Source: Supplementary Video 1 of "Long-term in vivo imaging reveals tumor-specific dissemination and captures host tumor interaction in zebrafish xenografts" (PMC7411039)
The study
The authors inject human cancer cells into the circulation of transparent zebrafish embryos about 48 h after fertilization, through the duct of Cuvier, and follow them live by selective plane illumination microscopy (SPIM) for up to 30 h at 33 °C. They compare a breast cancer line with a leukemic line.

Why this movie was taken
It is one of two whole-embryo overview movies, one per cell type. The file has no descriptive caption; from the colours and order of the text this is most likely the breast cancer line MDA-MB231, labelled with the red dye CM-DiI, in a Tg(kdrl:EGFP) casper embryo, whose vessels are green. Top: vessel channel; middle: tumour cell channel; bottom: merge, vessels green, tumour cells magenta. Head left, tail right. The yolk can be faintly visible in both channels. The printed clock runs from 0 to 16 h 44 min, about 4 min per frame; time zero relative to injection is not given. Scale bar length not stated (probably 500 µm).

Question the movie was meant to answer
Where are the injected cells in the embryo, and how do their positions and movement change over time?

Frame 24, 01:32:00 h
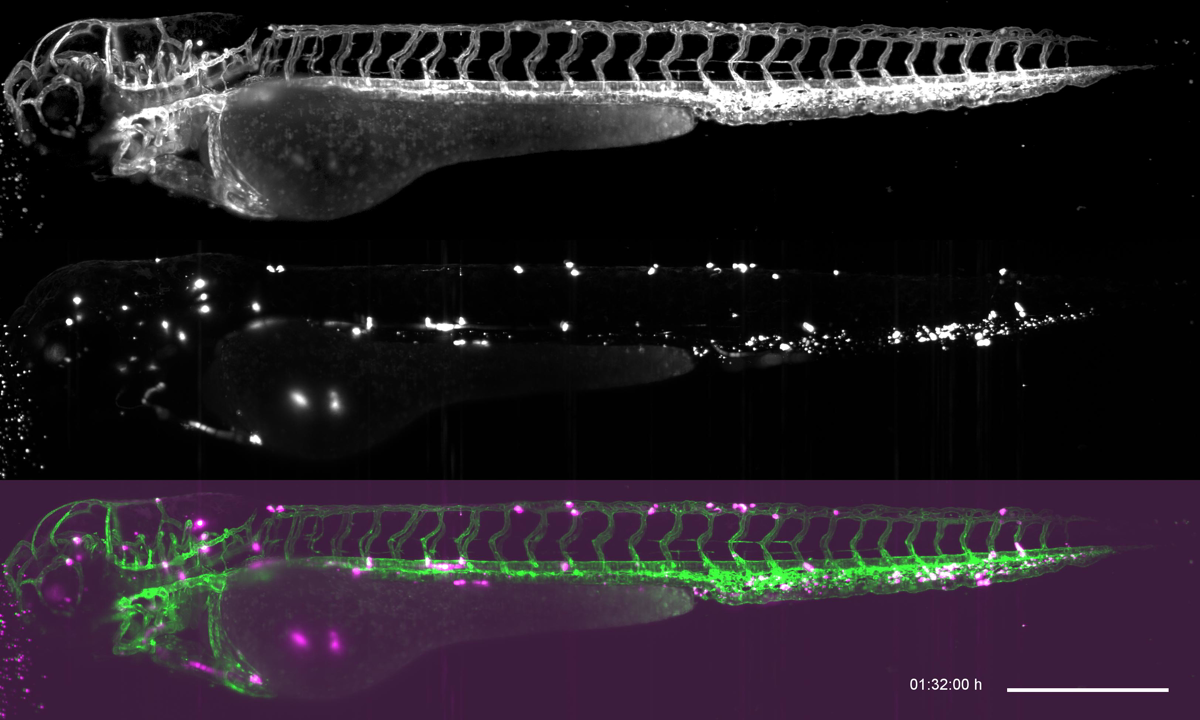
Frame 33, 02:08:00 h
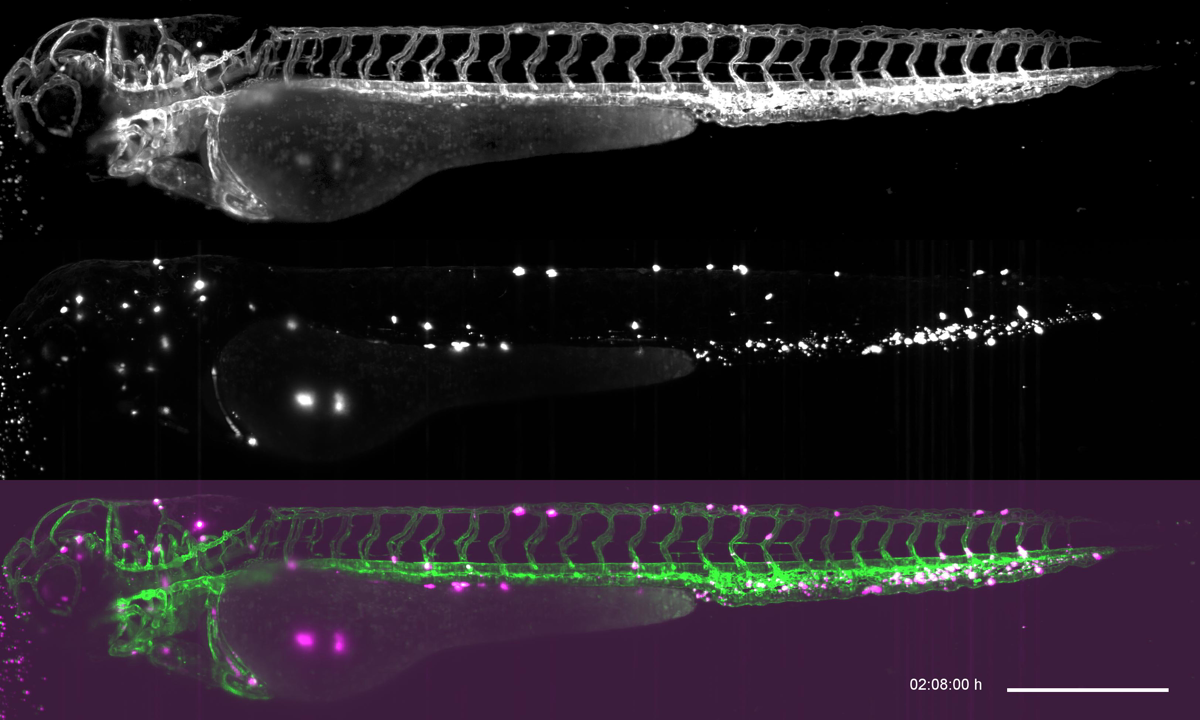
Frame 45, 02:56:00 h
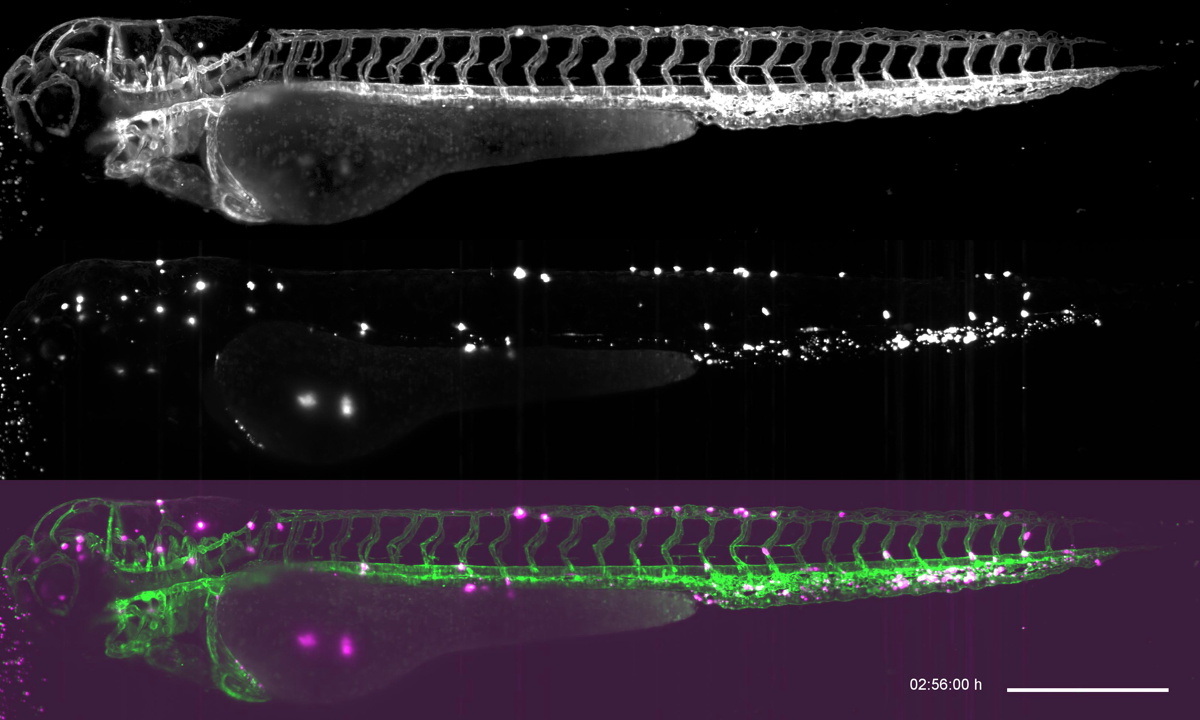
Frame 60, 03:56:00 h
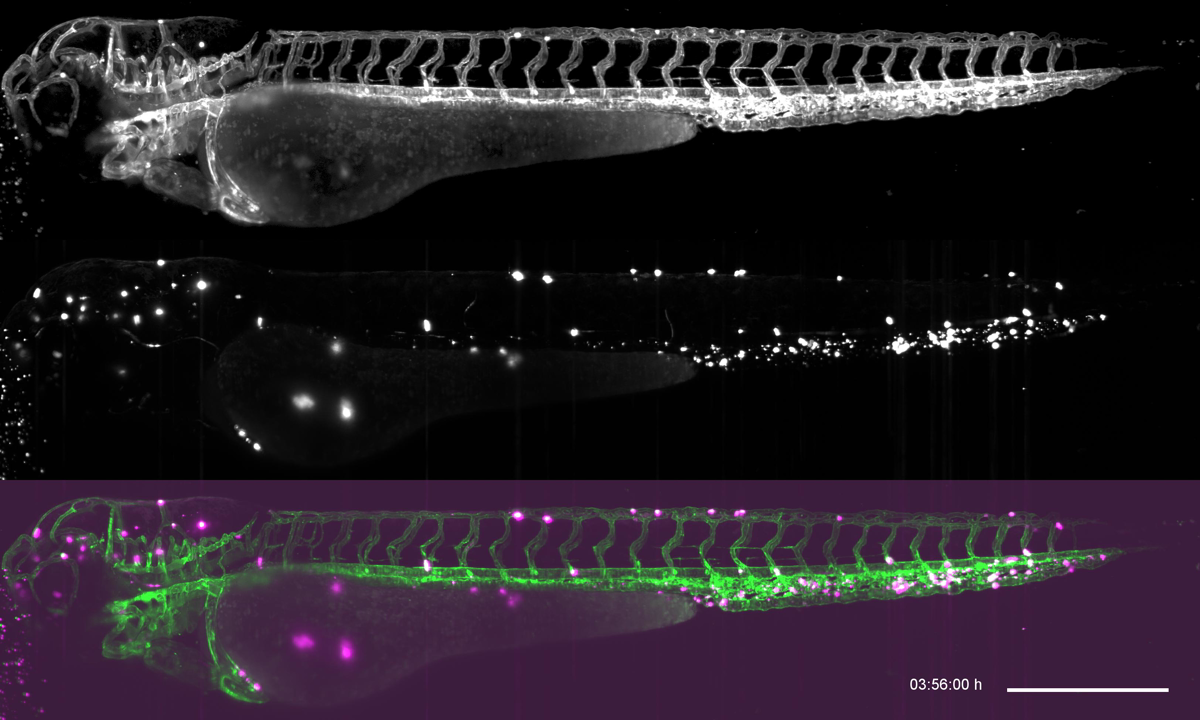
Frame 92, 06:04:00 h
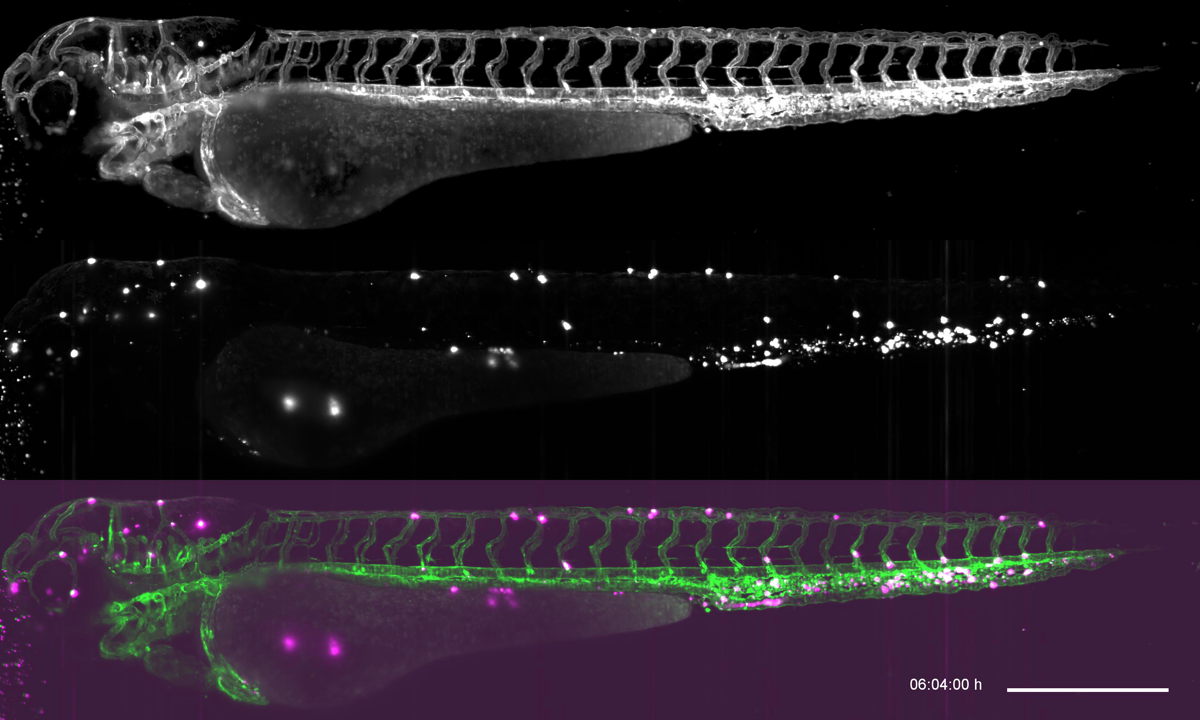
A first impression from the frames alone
Tumour cells creep over minutes to hours in a direction set by the branch. Seen: one tail branch carried cells ventrally on two occasions (1:24-3:40 and 6:36-8:56). Neighbouring branches each carried cells dorsally more than once. Shifting cells in the dorsal vessel mostly stepped headward. This is a third state between free flow and arrest. Known: intersegmental vessels are arterial or venous and carry blood up or down. Inference: pressure-driven squeezing would share the branch's flow direction, whereas randomly crawling cells would not. Flow-guided or upstream crawling is not excluded. The long pauses followed by abrupt steps (for example 13:24-13:28) look like threshold yielding of a wedged cell.

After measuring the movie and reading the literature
Leukemia cells creep one way through tail vessels
In one fish embryo, human leukemia cells held up in the small vertical tail vessels inched along for minutes to hours, and in most vessels every cell went the same way, though whether blood pushed them or they crawled is untested.

First, what could not be tested: blood flow was not measured, the heart was not stopped and no artery/vein marker was present. The cause of the movement is therefore inference.

What is seen is solid. Tumour cells in blood are usually described as flying past or stuck. Here, in one embryo, cells held in the small vertical tail vessels inched along for minutes to hours. After regional registration, kymographs show unbroken diagonal tracks. The vessel at x~774 passed cells downward in frames 23-56 and 101-135, as the first reader said; most neighbours passed them upward. Net speeds are 0.06-2.1 µm/min, with nearly all steps about a cell length or less, and large backward steps are rare (1 against 36). In the 8 branches with at least two passages, 26 of 28 passages follow the branch majority (p=0.007) and 6 branches are uniform.

The two mixed branches are informative. In projection each has two feet: upward tracks start at the foot ending in the aorta, downward tracks follow the foot crossing it towards the vein, and a track-blind profile finds both feet. Arterial vessels carry blood up and venous ones down (established knowledge), so this fits flow. One readable branch, 635, does not fit cleanly, and two are unreadable. The claim for the dorsal vessel is not established: 19 headward against 12 tailward shifts. 'Threshold yielding' rests on one jump of inferred identity.

The brief's identity is wrong. Movie 1 is leukemic OCI-AML3, and Fig. 1a shows this embryo. The authors call leukemic cells 'flying' and not amoeboid, and describe slow passage through such a vessel only for breast cells, as amoeboid migration. Fig. 6 adds no paths.

In the breast-line movie creep repeats, but the branch rule is weaker: 15 of 17 passages, p=0.13 alone, two branches mixed.

Pressure-driven squeezing is the best explanation (about 55%). Downstream-biased crawling (about 30%) predicts the same directions and stands; the authors report breast cells reaching some tails without a heartbeat. The nearest papers are the source itself and an in vitro study of cells pressed through narrow channels. What remains new is leukemic creep with a direction mostly fixed per branch, in one embryo. Brief reversible heart arrest with fast imaging and an arterial-venous reporter would decide the cause.

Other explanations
Active crawling biased downstream or by vessel type: 30%. For: the source reads similar ISV passage of a breast cell as amoeboid, with protrusion, and reports <10% of breast cells reaching the tail without heartbeat. Against: the authors say leukemic cells lack this. Predicts the same directions, so it is not excluded.
Unbiased crawling: 8%. Predicts mixed branches; 26 of 28 following the majority speaks against (p=0.007), but video 2 alone does not exclude it (p=0.13).
Different cells in succession: about 4% for the main tracks (steps about a cell length or less), about 25% for the single 78 µm jump.
Drift or growth: about 1% for ISV tracks; real concern for the dorsal vessel.
Upstream crawling: 2%; would need flow opposite to foot anatomy.
Percentages are judgement, not computed.

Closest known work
Nearest: PMC7411039 (source, opened): same movies, slow ISV passage of a breast cell and squeezing; read as active amoeboid migration. Left as new: leukemic cells do it too, in both directions, with direction mostly fixed per branch. PMC9072532 (opened, passages): pressure-driven traverse of capillary-sized channels over hours, in vitro, MCF-7; same kind of behaviour, no branch network, no embryo. PMC8222393 (opened, passages): tumour cells in 48 hpf zebrafish mostly stop at the arterio-venous junction; no ISV creep in the passages read. PMC6294260 (opened, passages): arterial/venous ISVs and their flow; endothelial, not tumour, cells move. PMC4277486, PMC8495265: search abstracts only. Ten searches did not retrieve the classic intravascular-migration papers, so absence is not shown.

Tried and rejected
Single tail-wide registration left jumps up to 5.9 px; replaced. First registration of video 2 failed by 60-250 px; redone. Dorsal-vessel direction: 19 v 12, not established. Video 2 branch consistency alone: p=0.13. Foot profile: 635 does not fit, 935/965 unreadable. Reading flow direction from streaks: impossible, projected smears carry no sign. A check was a script error. Breast-line identity in the brief: rejected.

